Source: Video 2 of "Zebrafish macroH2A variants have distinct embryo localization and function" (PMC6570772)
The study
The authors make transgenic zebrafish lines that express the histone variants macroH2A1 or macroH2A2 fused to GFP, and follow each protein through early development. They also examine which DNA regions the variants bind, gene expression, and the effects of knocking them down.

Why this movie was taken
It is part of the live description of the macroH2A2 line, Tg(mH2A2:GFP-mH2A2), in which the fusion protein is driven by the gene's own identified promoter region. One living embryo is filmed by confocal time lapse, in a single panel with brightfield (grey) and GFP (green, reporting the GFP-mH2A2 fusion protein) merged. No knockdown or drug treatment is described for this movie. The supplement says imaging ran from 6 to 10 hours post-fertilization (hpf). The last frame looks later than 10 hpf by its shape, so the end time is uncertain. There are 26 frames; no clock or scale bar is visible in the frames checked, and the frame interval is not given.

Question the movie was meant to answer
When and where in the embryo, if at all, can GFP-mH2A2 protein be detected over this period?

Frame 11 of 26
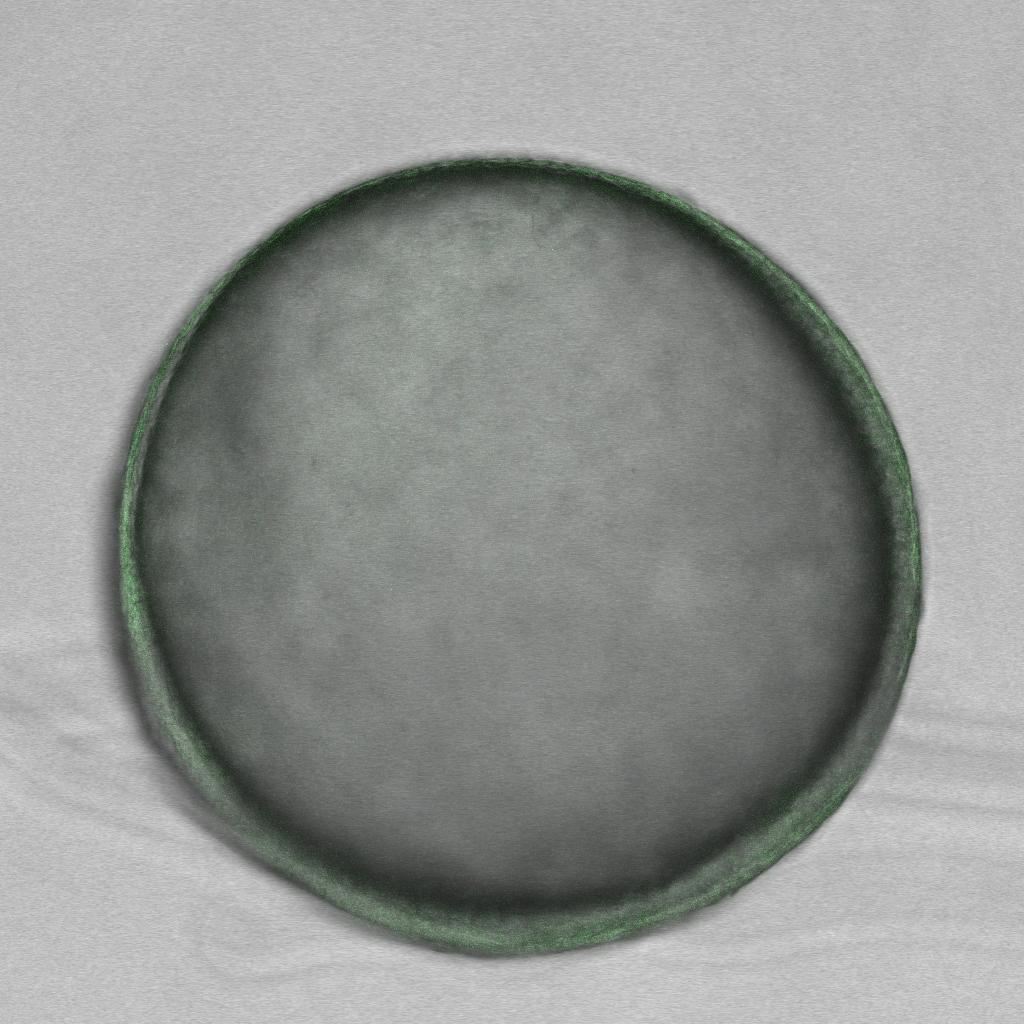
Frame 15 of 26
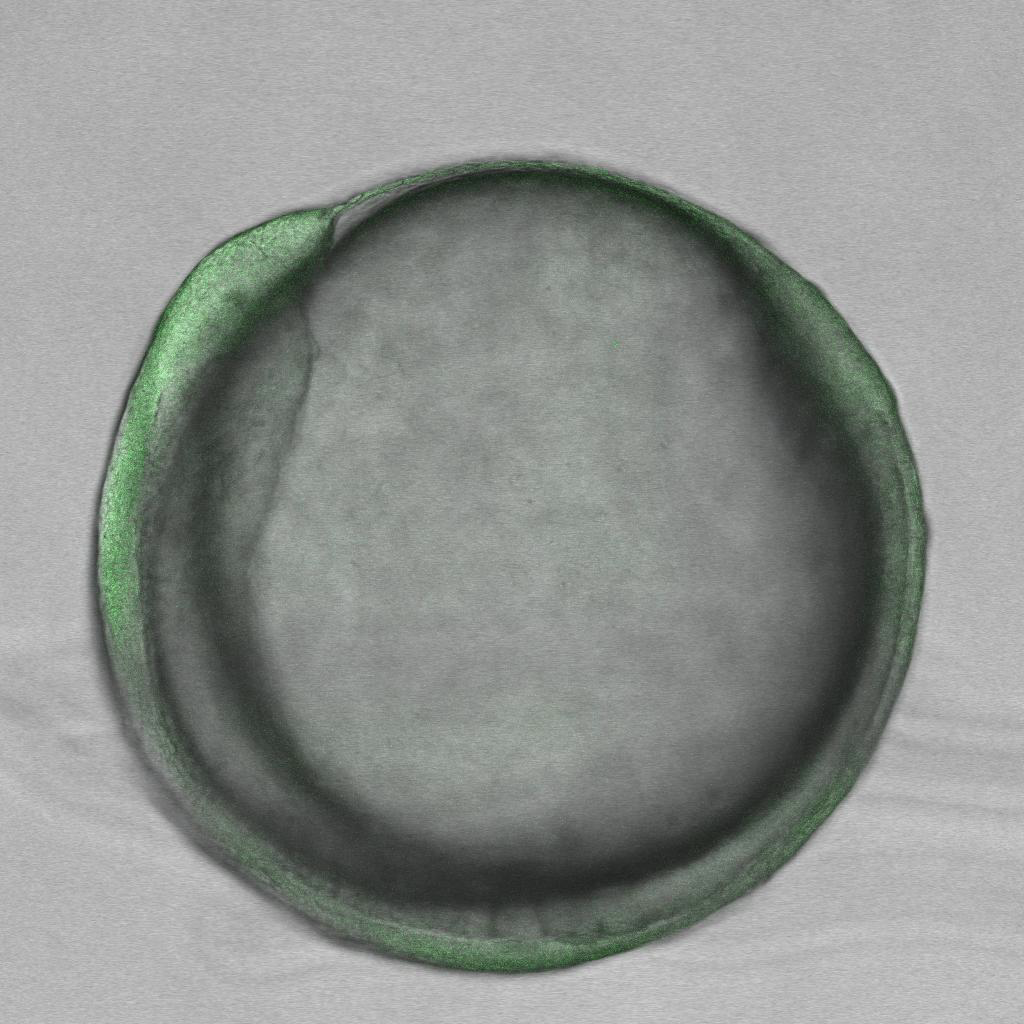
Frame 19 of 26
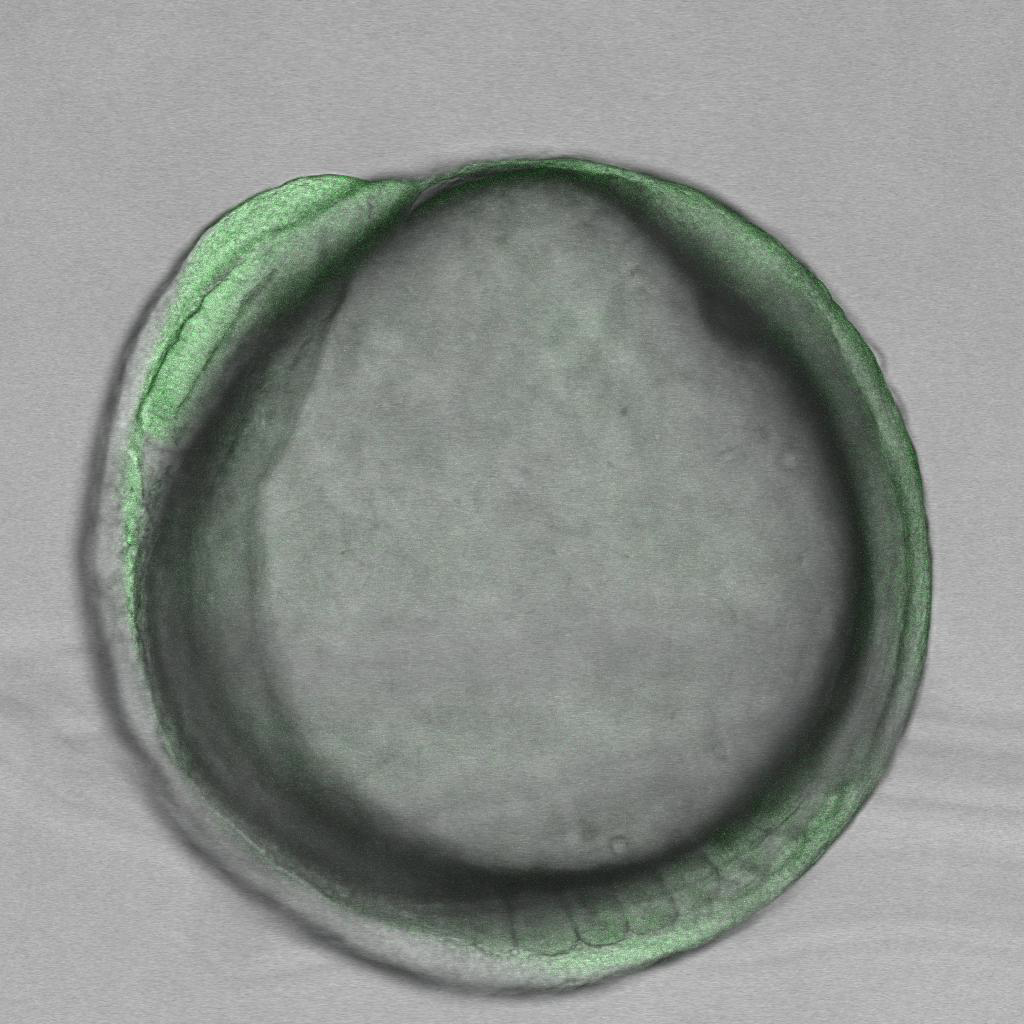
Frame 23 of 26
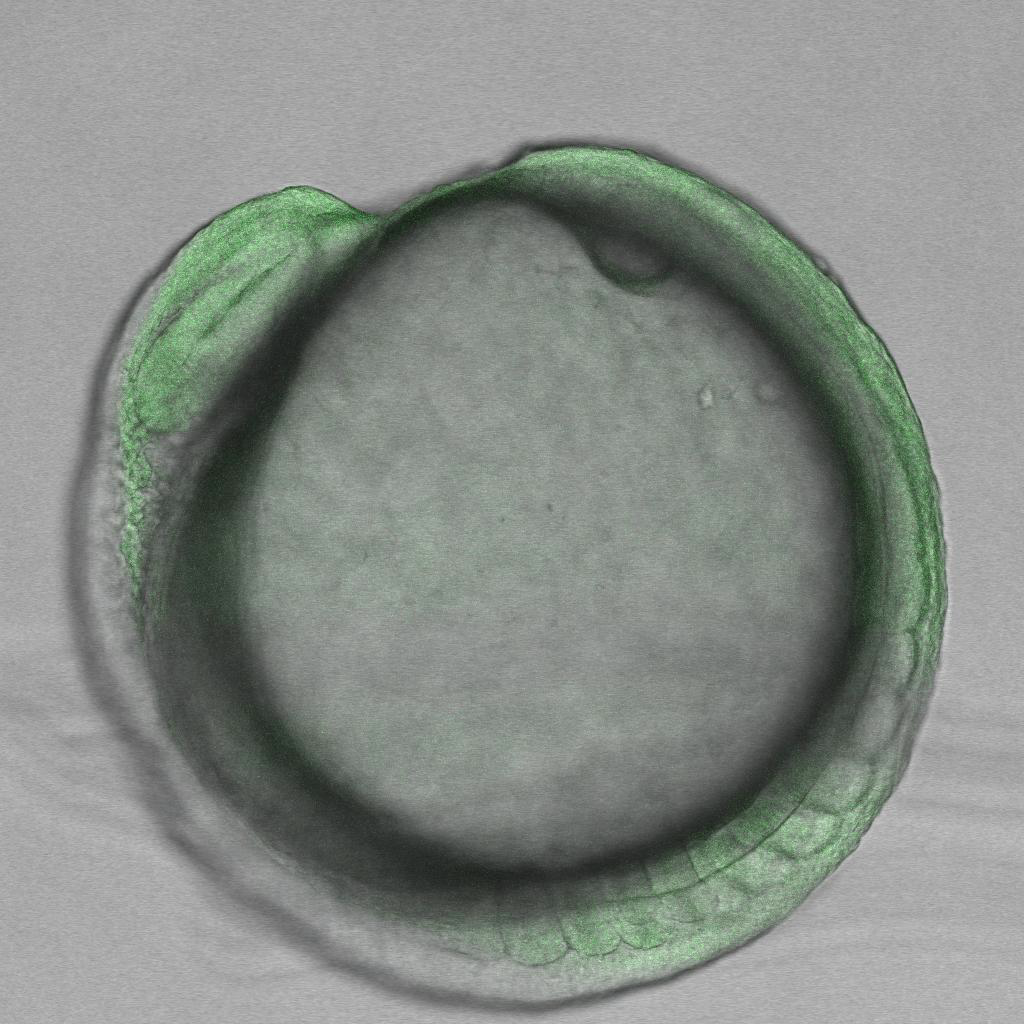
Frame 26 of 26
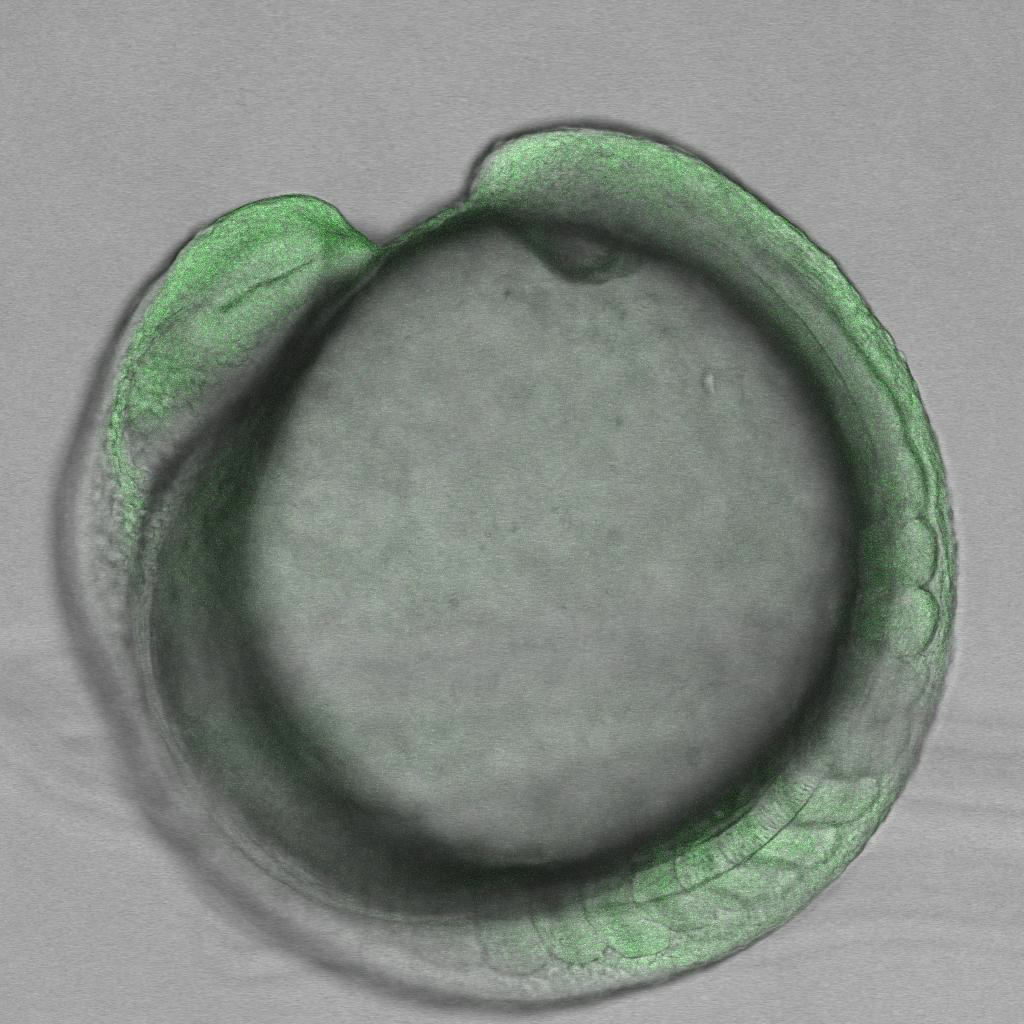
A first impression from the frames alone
GFP brightens in the head first, and later in the tail bud and posterior somites. The frames show the head brightening from frames 12 to 15 and then nearly levelling off, while the tail bud and posterior trunk brighten mainly after frame 19. A global gain change would not produce this order. Inference: the promoter or protein stability may act in an anterior-to-posterior sequence. The head enters the section abruptly at frame 12, so the start of its rise is confounded.

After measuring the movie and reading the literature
Head turns green before tail, cause unproven
In one zebrafish embryo carrying a GFP-tagged histone variant, the head glows brightly two to three hours before the back of the body and tail catch up, and part of that lag remains after matching the regions for thickness and local light, although the start in the head was out of view and no one has tested why.

What is missing first: this is one embryo, one optical section, with no ubiquitous reporter and no second movie over the same stages, and the head was not in the section before frame 12. The cause of any regional order is untested.

The embryo carries GFP-tagged macroH2A2 and was imaged every 20 minutes, by shape from about 8 to 16 hpf, so the stated 6-10 hpf is wrong.

The reader's observation is in the pixels. Head GFP doubles between frames 11 and 15 (21 to 46) and then levels off. Tail bud stays at 21-23 until frame 15 and reaches 40 by frame 26. Half-rise: head 12, anterior trunk 14, somites 19, posterior trunk 20, tail bud 21. A thin rim strip stays at 10-15, so the gain did not step.

Much of this is geometry. Each region brightens as more of it lies in the section (r = 0.73-0.96), and head and tail bud both brighten as they clear the dark shadow at the yolk edge. Brightfield and thickness together explain 54% of the variance. The second movie of the line shows the same trap: its head 'brightens' by a quarter while its area in the section doubles.

I therefore matched wedges of tissue for brightfield and thickness within the same frames. The head was still brighter than posterior trunk in 55 of 55 matched wedges at frames 13-15 (37 vs 16), with the gap closing to 39 vs 34 at frames 22-24. Against tail bud it was brighter in 28 of 28 at frames 16-18 (37 vs 27), closing to 35 vs 33. So geometry alone does not account for it on the measures available.

Three results go the other way. At frames 13-15 the matched tail-bud wedges, all dark and thin, show no head advantage (13 of 49). In one brightfield band, 75-100, head and tail bud are equal at frames 15 and 19 and differ only at 26. Somites rise once, then stay near 25 while the head is 42-51, so this is not a simple wave. Matching also cannot correct for tissue lying between the section and the lens, and neural tissue may just hold more nuclei.

The source paper reports macroH2A2 appearing in the whole body from 10 somites to 24 hpf, with no order. Its head-dark RNA staining at 24 hpf is shared by the ubiquitous-promoter line, and Figure S1 scores no regions.

I give a real head-first order 38%. Decisive test: whole-embryo stacks of several embryos with a ubiquitous nuclear red reporter, GFP/red in head, somites and tail bud, 10 to 16 hpf.

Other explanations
1. Section entry and optics only, about 35%. For: head steps 12 to 42 exactly as its brightfield goes 50 to 124, tail bud 16 to 37 with 61 to 123; Video 3's head 'brightens' again, 53 to 66, while its area doubles. Against: the gap survives matching for brightfield and thickness. Matching cannot capture depth of overlying tissue, so this is not excluded.
2. Tissue composition: dense neural tissue has more nuclei per volume, so equal expression per cell looks brighter in the head, about 15%. For: somites stay dimmer. Against: does not by itself explain the tail and posterior trunk catching up. Not testable here.
3. Global gain, laser drift or saturation: rejected (head flat while tail rises; thin rim 10-15; smooth brightfield decline).
4. Body autofluorescence: unlikely; trunk is 4-6 against yolk 24-26 in Video 1, though settings may differ and no non-transgenic sibling of this line is available.

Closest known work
PMC6570772, the source, is the only paper opened. Same: this line, this movie, GFP rising in the body during segmentation, head-heavy RNA at 24 hpf. Left as new: the measured head-before-posterior order at about 12-16 hpf, in one embryo. Seen only as search abstracts: PMC9120515 (macroH2A1 versus macroH2A2 in mouse hippocampus), PMC13566895 (macroH2A2 in cultured cells), PMC8232725 (review). Six searches showed no other zebrafish macroH2A2 time course; they cover titles and abstracts of openly licensed papers only.

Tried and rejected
My first draft called this mainly an artefact; the matched-wedge test went against that and I withdrew it. Yolk autofluorescence as a gain reference: rises 4.7 to 8.0 beside the tail in step with tail GFP, against my present reading, but in Video 3 yolk falls 13 to 3 while body GFP holds, so not a valid reference. Display blending: green rises with brightfield inside most tissue, fine-scale correlation 0.02. Defocus alone: tail-bud brightfield sharpness is 2.6-2.9 in frames 15-26 while GFP rises. Nuclear segmentation: impossible at this compression. A fixed horizontal shadow crosses the lower right of the section; being fixed it should not create a rise.

